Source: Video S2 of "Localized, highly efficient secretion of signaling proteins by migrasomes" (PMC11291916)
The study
The authors use cultured mouse L929 fibroblasts. Migrating cells leave thin membrane tethers, called retraction fibres, at their trailing edge. Migrasomes are large vesicular structures, about 2 µm across on average, that form on these fibres and can contain smaller intraluminal vesicles. The study asks where those vesicles come from and what happens to them.

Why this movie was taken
It is part of the work on SNARE proteins in migrasomes. Untreated L929 cells stably express GFP-VAMP2, shown in yellow on black. VAMP2 is a v-SNARE, used here as a marker of secretory carriers. It is the only channel; there is no separate marker for the migrasome membrane or the cell body. Live imaging, single panel, probably by confocal microscopy on a fibronectin-coated dish (the methods' usual set-up for long time-lapses). One frame every 30 s; the printed clock (h:min:s) runs from 00:00:00 to 01:26:30. Scale bar 2 µm.

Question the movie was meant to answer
Where is the VAMP2 signal in migrasomes, and does its distribution change over time?

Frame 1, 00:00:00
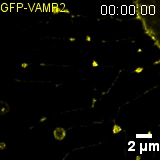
A migrating L929 fibroblast has left retraction fibres on the substrate, and migrasomes at different stages of growth sit along them. Several fibres run back to the cell margin just inside the field, so this is probably its trailing edge. A retraction fibre is a thin tube of plasma membrane. In other work, puncta slide along such fibres and coalesce into small swellings, which then recruit tetraspanin-4 and grow into migrasomes (PMC9950420). VAMP2 is anchored in the membrane of secretory carriers. It pairs with partner SNAREs on the target membrane to drive fusion, after which it remains in that membrane. GFP-VAMP2 can therefore mark either unfused carriers or membrane that has already received them, and the movie asks which pattern migrasomes show over time.

At the start, VAMP2 is already outside the cell body. It is faint and beaded along the fibres and concentrated in the swellings. Most swellings are under 1 µm and look filled, too small to separate rim from lumen. The migrasome at a fibre junction has mottled contents, suggesting several packed carriers. A rounder one, about 1.5 µm wide, carries VAMP2 mainly at its periphery, either in the limiting membrane or on vesicles lying against it. A dim ring cut by the field edge far from the cell (the left-edge ring) encloses a bright spot, probably an intraluminal vesicle or cluster.

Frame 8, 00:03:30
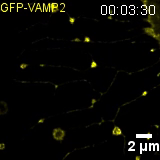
The fibroblast keeps pulling away, its margin receding by up to about 1 µm while a small lobe pushes out beside it, and VAMP2-rich swellings shift along the fibres left behind. The large spindle-shaped swelling nearest the cell slides about 1.7 µm cellward in the first minute and leaves the field by 02:00. Its fibre stays, and the nearby branch point hardly moves, so the swelling travelled along the tether rather than being reeled in with it; membrane tension or active transport could drive this. The lower fibre does the opposite. A bright swelling stands there from 01:30, on the cell side of a faint bead, and by 02:30 a single brighter body lies beyond the bead's position, moving outward. A swelling that slid in from the cell side and swept up the bead would explain this better than local gathering of membrane. On the uppermost fibre, a compact swelling appears to separate from the large VAMP2-rich migrasome there at 02:00 and settles beside it.

The large round migrasome keeps its patchy VAMP2 periphery, and the junction migrasome now shows a clearer rim with internal structure. In the left-edge ring, the bright spot shifts to the very edge of the field and is lost after 02:30. It probably moved out of view, so fusion or release cannot be inferred.

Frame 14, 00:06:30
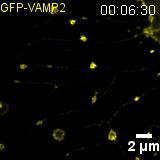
VAMP2-bearing swellings are now moving both ways along the fibres, and on one fibre two meet. A small swelling on the uppermost fibre travels about 3 µm away from the cell in 3 min, and the one on the lower fibre slides about 1.3 µm outward, while another bead creeps cellward. Such mixed directions argue against a simple pull toward the cell; local membrane tension probably contributes. On the second fibre, two neighbouring swellings come together by 00:05:00 and look like one body from 00:05:30, though contact alone does not prove that their membranes fused.

The junction migrasome shifts about 0.8 µm with its tether and now looks more hollow, with uneven VAMP2 along its rim. A small swelling below the branch also opens a darker centre, perhaps through growth or a change of focus. The large round migrasome keeps its ring. In the left-edge ring a bright spot is back by 00:06:00, so the earlier disappearance was more likely movement out of view than fusion or release.

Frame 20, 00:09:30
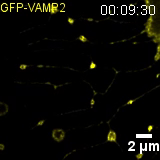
The fibroblast's rear edge is still active: it draws in small protrusions in places, while farther along a VAMP2-rich lobe enters the field from 08:00 to 08:30, so the margin is not simply retreating. One bright swelling slides about 0.8 µm cellward, reaches the margin by 07:30 and can no longer be told apart, so it may have been reabsorbed. By 09:30 VAMP2 beads line the second fibre near the cell. Carriers or membrane may be entering it, though a fibre settling into focus would look similar.

On the lower fibre, the swelling runs about 1.2 µm outward by 08:30, then partly returns, supporting fluctuating local forces over a steady pull.

The large round migrasome and the junction migrasome keep VAMP2 mainly at their peripheries. The compact migrasome on the middle fibre briefly shows a dark centre at 08:00–08:30, then looks filled again; tilt, focus or vesicle rearrangement explains this better than growth. The spot in the left-edge ring vanishes again by 07:00, its fate still unresolved.

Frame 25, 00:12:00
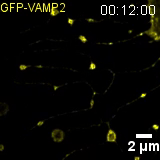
The fibroblast withdraws the lobe it had just extended. The lobe enlarges until 10:00, is almost gone by 10:30, and leaves the middle fibre curving up to the retreated margin, so retraction appears to be laying down fresh fibre. Near that margin a small VAMP2 bead moves about 1.8 µm cellward in a minute, then dims beside it, perhaps returning to the cell.

The lower-fibre swelling slides about 4 µm cellward by 10:30, then comes back about 2.5 µm, too large and reversible for steady reeling in; shifting membrane tension is likely. On the second fibre, a discrete bright VAMP2 bead appears at 11:30 and by 12:00 lies about 2.4 µm farther from the cell, with a second bead behind it. They could be carriers entering the fibre or membrane swellings sliding along it, but either way VAMP2 is moving outward from the cell.

VAMP2 still outlines the junction migrasome, whose centre looks clearer. The rims of the large round migrasome and of the left-edge ring both dim at 12:00, while their interiors do not brighten. A small focal shift explains this, and it gives no sign of VAMP2 entering the lumen.

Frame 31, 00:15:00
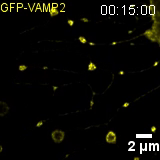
Membrane carrying VAMP2 is moving outward from the fibroblast on several fibres at once. Two beads on the second fibre travel about 2.3 and 3.4 µm away from the cell, and the leading one stops beside a larger migrasome without visibly merging. On the middle fibre a bead creeps for two minutes, then jumps roughly 3 µm in 30 s toward the branch as another follows it into view. The lower-fibre swelling first slips cellward, then runs outward mainly after 14:00. Such bursts suggest released tension or membrane flow, though whether the beads are internal carriers or fibre swellings remains unresolved.

The compact middle-fibre migrasome widens from about 0.8 to 1 µm and keeps several dark pockets among VAMP2-rich walls, so growth now looks likelier than I suggested earlier. The junction migrasome rounds up as its neck fades, perhaps relaxing or detaching. It, the large round migrasome and the left-edge ring all show VAMP2 rims around dimmer interiors, so the dip in rim signal at 12:00 was only brief.

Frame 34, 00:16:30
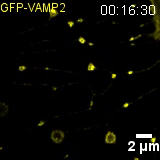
VAMP2-bearing membrane now moves in opposite directions on neighbouring fibres. On the middle fibre the trailing bead accelerates away from the cell, covering about 3.5 µm in 90 s. The leading bead stays nearly still until 16:00, then slips about 0.8 µm into the branch point and becomes angular, as membrane lodged where fibres meet might. On the second fibre the trailing bead runs about 2.3 µm cellward, reversing its earlier course, as the fibroblast withdraws its lobe. The retracting rear could be drawing membrane back, but a bead just beside it stays put and the lower-fibre swelling has paused, so each fibre behaves independently.

VAMP2 remains peripheral in the large round migrasome. A bright internal feature appears in the junction migrasome at 16:00, then gives way to haze by 16:30; a mobile intraluminal vesicle or a focal shift could explain it. The migrasome on the second fibre now shows a dark centre within a VAMP2 rim, so it may be a small hollow migrasome rather than a solid mass of carriers.

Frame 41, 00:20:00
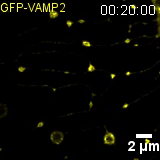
The bead parked beside the second-fibre migrasome has joined it. The two stay distinct until 18:00 as the migrasome drifts toward the bead, and by 19:00 only one body remains, later elongating along the fibre around a dark centre. Membrane fusion, which would add the bead's VAMP2 to the migrasome, could explain this, but so could tight packing below the resolution limit.

Nearer the cell, a streak-like bead on the same fibre compacts into a swelling about 0.7 µm wide that shows a darker centre from 19:00. Some beads may therefore be early migrasomes rather than single carriers. Beyond the compact migrasome, another bead creeps about 2.5 µm cellward, while the lower-fibre swelling stays almost still. The fibroblast's rear withdraws slightly, and a beaded strand comes into view beside it.

The junction migrasome's neck is visible again from 18:00, so it had not detached as I suggested. Its haze clears by 17:00, and VAMP2 again forms a bright, uneven rim; the large round migrasome's rim is unchanged.

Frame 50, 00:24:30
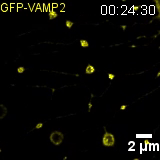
Migrasomes are now gathering in VAMP2-bearing membrane that slides outward along their fibres, with three encounters in about two minutes. On the middle fibre, the trailing bead reaches the branch-point swelling at 21:00, and the two form one larger body from 21:30. On the uppermost fibre, a bead is absorbed into the outline of its neighbouring migrasome by 22:00. On the second fibre, the small hollow swelling runs about 3.4 µm away from the cell by 22:00 and has joined the migrasome by 23:00. These bodies stay single, which suggests fusion or coalescence of fibre membrane, but the mottled second-fibre migrasome could still hold separate compartments packed together.

A swelling is also born here. The beaded strand beside the fibroblast's rear shortens as the rear withdraws roughly 2 µm, and by 21:30 it has collapsed into one small VAMP2-rich swelling that then stays put. Slack fibre membrane gathering into a bulge would explain this.

The compact middle-fibre migrasome rounds up to about 1.1 µm, with VAMP2 patches around a clearer dark centre. No visible bead joins it, so it may be swelling or rearranging vesicles. The large round migrasome keeps its VAMP2 rim; the junction migrasome's interior hazes again, probably through focus or mobile contents.

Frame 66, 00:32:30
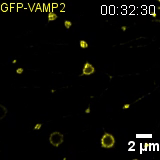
The compact middle-fibre migrasome takes in the VAMP2-rich swelling from the branch point and becomes hollow. The swelling crosses about 2.5 µm by 26:00, leaving only a faint node, and sits as a bright corner on a now triangular migrasome. The contents look mottled at 27:00, form thick wall patches by 28:30, and from 29:30 leave a hollow body with one VAMP2-rich patch along its wall, as the migrasome widens from about 1.1 to 1.4 µm. Fast docking followed by minutes of redistribution suggests that the swelling's membrane joined the migrasome, but much of its VAMP2 still lies in a discrete patch, probably unfused vesicles. A faint bead also creeps in along the outer side of the fibre and docks by 29:00, persisting as a nub.

Farther out, beside a small migrasome, a dot of VAMP2 appears from faint fibre at 31:30–32:00. No bead is seen arriving, so collapsing fibre membrane may be gathering there.

The junction migrasome clears to a bright, beaded VAMP2 rim while widening slightly to about 1.6 µm. The large round one widens to about 1.75 µm as its rim fades to less than half its starting signal, through membrane spreading and probably bleaching.

The fibroblast extends a lobe at 26:00, then withdraws almost out of view by 30:00. VAMP2 beads on the second fibre thin out, so supply from the cell may be waning.

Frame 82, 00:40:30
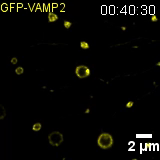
Migrasomes far from the fibroblast are swelling into hollow bodies, with VAMP2 shifting from a filled signal to a rim. Three small ones along the outer fibres do this with no visible bead joining. The newest, a dot of about 0.45 µm, roughly doubles in signal from 32:30 to 36:30, so it is still gathering VAMP2 membrane, then opens into a dimmer ring of about 0.8 µm by 38:00. The striped one becomes a clear ring from 34:00. Entry of fluid, with packed vesicles merging with the wall, could produce this.

The compact middle-fibre migrasome keeps a VAMP2-bright cluster that moves around its wall and briefly stretches across the lumen at 35:30. At 38:30 the migrasome slips about 0.5 µm away from the cell, loses its nub and rounds up to about 1.7 µm, as if a tether had let go. The cluster is out of view at 38:30–39:00 and back by 39:30, so tilt or focus hid it. It is probably one or more mobile intraluminal vesicles.

Contact need not mean merging: a bright body slides in from the cell side at 33:00, touches the small swelling left by the collapsed strand at 37:30, then parts and leaves by 41:00.

The junction migrasome reaches about 1.9 µm, with transient internal spots, while the large round one barely changes. VAMP2 along the lower fibre fades, consistent with waning supply. The uppermost migrasomes stay mottled, so maturation is not synchronous.

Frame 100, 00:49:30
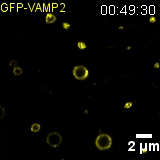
The compact middle-fibre migrasome is still rearranging its VAMP2-rich contents along its wall. The bright cluster moves from the cell-facing side to the lower wall, thins at 43:30, and is thick on the far lower wall at 45:00. By 48:00 it is several small beads on the cell-facing side, then a flatter crescent at 49:30. Several mobile intraluminal vesicles touching the wall would explain this; rotation of the migrasome could too. The crescent may be vesicles flattening against or joining the limiting membrane, but earlier patches reappeared, so fusion is unproven. The migrasome widens only slightly, to about 1.9 µm.

The largest uppermost migrasome now opens into a ring with a bright corner, clearest from 48:00, so hollowing spreads there too; its two neighbours stay mottled with shifting dark pockets. The two small outer rings draw together until they touch while keeping separate outlines; the smaller dims as it widens slightly, through membrane spreading, bleaching or focus. The junction migrasome loses the bright patch it carried at 41:30 and keeps a fairly even rim, while the large round one's VAMP2 rim goes on fading slowly. No bead joins any migrasome, suggesting the contents are now being rearranged without visible new delivery.

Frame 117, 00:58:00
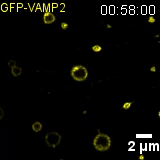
The compact middle-fibre migrasome still holds a separate, mobile VAMP2-rich cluster, so the crescent at 49:30 had not merged into the wall. It breaks into small patches by 51:00, gathers into a bright knot by 54:00, bulges into the lumen at 55:00 and 56:30, then lies flatter on the side away from the cell at 58:00. This best fits intraluminal vesicles that dock loosely and regroup; rotation of the migrasome could move them but would not change the cluster's form. The migrasome widens slightly, to about 2 µm.

The mottled second-fibre migrasome stays nearly in place until 56:30, then slides about 2 µm cellward by 58:00 and becomes spindle-shaped. A sudden shift in fibre tension probably moved it, so even larger migrasomes remain mobile on their fibres. The largest uppermost one opens into a clearer ring with a shifting bright corner, while its small neighbour stays mottled. The junction migrasome keeps a beaded rim until about 57:30, when VAMP2 material shows inside its wall again, so it too still holds contents. The large round one stays a dim, beaded ring, and the two touching outer rings remain separate. No bead visibly joins any migrasome.

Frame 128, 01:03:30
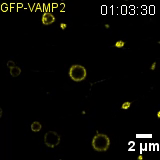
The compact middle-fibre migrasome now resolves into a ring with VAMP2 almost entirely at its periphery. Its bright cluster shrinks to a thin wall patch at 59:00 and can no longer be told apart from 59:30, apart from a weak patch at 01:02:00. This is its longest clear spell so far. The typical rim signal is about what it was at 40:30 although the surface has grown about 1.6-fold, whereas the large round migrasome's rim has faded by about a third while growing much less. VAMP2 has therefore probably been added to the compact migrasome's wall, as intraluminal vesicles fusing with the limiting membrane would do; vesicles dispersed along the wall would look similar. The junction migrasome shows a similar sequence: a bright wall patch from 58:30 to 01:01:30 gives way to a beaded rim around a clear lumen.

The mottled second-fibre migrasome slides about 3 µm cellward by 01:00:00, then stalls and wavers while keeping its compartments, so transport alone does not trigger clearing. The largest uppermost migrasome also retains a bright internal patch near its wall. Rearrangement of contents therefore remains specific to each migrasome.

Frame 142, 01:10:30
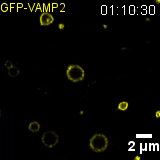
The lower-fibre swelling, now a spindle-shaped migrasome between the middle-fibre and junction migrasomes, rounds up and hollows out. Its VAMP2-rich compartments give way to a thick ring around one dark centre, clear by 01:08:00, while its width across the fibre rises from about 0.8 to 1.1 µm. Its VAMP2 signal in this optical section also rises by over a third in five minutes, although no bead visibly joins it. Swelling as vesicles move to or fuse with the wall would explain the opening; material from above or below entering the section may explain the added signal.

The mottled second-fibre migrasome wavers until 01:06:00, then runs about 2.7 µm cellward in a minute and reaches the field edge by 01:09:30. It still had separate dark pockets when last clearly seen at 01:08:00, so travel again does not force clearing.

In the compact middle-fibre migrasome a modest VAMP2-bright patch returns to the wall from about 01:04:30 and is a bright knot at 01:10:00, so its earlier clear rim does not show that all its vesicles had fused. A bright spot shifts inside the largest uppermost migrasome, probably a mobile intraluminal vesicle. The junction and large round migrasomes keep beaded rims.

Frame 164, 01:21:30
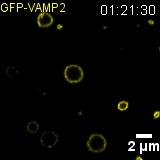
The compact middle-fibre migrasome again loses its VAMP2-bright cluster, leaving an almost even rim. The patch thickens by 01:12:30, is a bright knot at 01:15:30, spreads into a thinner arc at 01:17:00–01:18:00, gathers once more into a knot at 01:19:00, and cannot be told apart from 01:19:30 to 01:21:30. The migrasome widens from about 2.2 to 2.4 µm. Intraluminal vesicles fusing with the limiting membrane, then lateral spread of their VAMP2, would fit the loss, but the arc that regathered at 01:19:00 shows that spreading along the wall is not yet fusion.

The two touching outer rings are both present at 01:16:30, but only the larger remains from 01:17:00. The larger neither widens nor brightens at that moment, as a merger should make it do, so the smaller one more probably burst, detached or left focus.

The largest uppermost migrasome clears its central spot by 01:11:30 and widens from about 1.7 to 1.9 µm, but a bright patch lies against its wall for most of the time from 01:12:00 and is fainter at 01:21:30. The spindle-shaped one opens slightly further, while the small mottled neighbour still looks packed, so clearing remains asynchronous.

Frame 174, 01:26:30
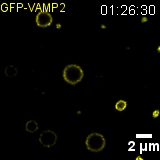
Both the compact middle-fibre and the largest uppermost migrasome still contain mobile VAMP2-rich material, so the even rim at 01:21:30 did not mean the former's vesicles had all fused. After about four minutes with an even rim, a bright knot builds on its cell-facing wall from 01:24:00, is clear from 01:24:30 to 01:25:30, then fades by 01:26:00, too briefly absent to distinguish fusion from movement out of focus. In the uppermost one, a patch shifts along the lower wall from 01:22:30 to 01:25:00. A spot appears in mid-lumen at 01:25:30 and a bright knot is back on the lower wall at 01:26:00, as an intraluminal vesicle that leaves the wall and docks again would produce; neither is visible at 01:26:30. Both migrasomes widen slightly, to about 2.5 and 2 µm.

The small mottled neighbour stays packed. The smaller outer ring has not returned, making a brief focal excursion less likely, though its fate remains open.

Over the movie, VAMP2 shifts from filled, mottled signal to mainly peripheral rings as migrasomes enlarge. That is consistent with carriers fusing with the limiting membrane, but single fusion or release events are not resolved here.

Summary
A migrating fibroblast leaves retraction fibres whose membrane swells into migrasomes, and VAMP2-bearing material reaches these swellings outside the cell body. At 00:00 most swellings are small and look filled with VAMP2; the large round migrasome and the left-edge ring are already clearly ringed. Over the first 25–30 min the cell's rear repeatedly extends and withdraws, VAMP2 beads travel both ways along the fibres, and several join swellings or migrasomes (02:30–26:00). New swellings also form where a strand collapses (21:30) and on a thinning outer fibre (32:00). The fibres then fade, probably through waning supply, fibre loss or bleaching, and no further bead is seen joining. Migrasomes keep enlarging. The compact middle-fibre one widens from about 0.7 to 2.5 µm as its contents become wall patches, a mobile cluster and finally mostly a rim. The junction migrasome follows a similar course. The large round one grows from about 1.5 to 2.2 µm while its rim fades. By 01:26:30 most large migrasomes are VAMP2 rings, while some small ones stay packed.

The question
The movie answers this partly. It clearly shows VAMP2 in migrasomes and a changing distribution. The compact migrasome is filled at 00:00:00 and 00:12:00, patchy at 00:24:30, ringed with a bright cluster at 00:58:00, and almost evenly ringed at 01:26:30. The junction, uppermost and spindle-shaped migrasomes support the same shift at different times. VAMP2 carriers fusing with the limiting membrane would produce this, and other work reports SNARE-mediated exocytosis in migrasomes (PMC11473597). However, wall patches vanished and returned until 01:26:00, and without a membrane marker a rim cannot be separated from vesicles pressed against the wall. Neither individual fusion nor release of cargo is shown.

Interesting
1. The compact migrasome's rim keeps its VAMP2 while it grows. From about 40 min to the end its surface grows about 2.3-fold, yet its typical rim signal falls only by about a fifth; dilution alone would more than halve it. The large round and junction migrasomes fade more than dilution predicts over the same time. The compact one, with the most persistent mobile cluster, is the exception, so fusion of its own vesicles may feed the wall. I am confident of the contrast, less so of the cause: focus and vesicles lying along the wall could contribute. A membrane dye with volume imaging, with and without SNARE inhibition, would test this.

2. Beads reverse direction and move independently on neighbouring fibres, sometimes covering 3 µm within 30 s, before joining migrasomes. Tension-driven membrane flow is plausible; transport by the actin motor myosin-5a, known to carry secretory vesicles into migrasomes (PMC11473597), is an alternative. The movement is clear, the mechanism uncertain. Image membrane and cytoskeletal markers together, change tension, or cut fibres with a laser.

3. Clearing is asynchronous: the small neighbour of the uppermost migrasome stays packed and dims without growing after 32 min, while the larger one hollows and reaches about 2 µm. Partner SNAREs, calcium or fibre connection may differ. The contrast is clear; the cause is a guess. Two-colour SNARE imaging, calcium sensors and photobleaching of single migrasomes would help.

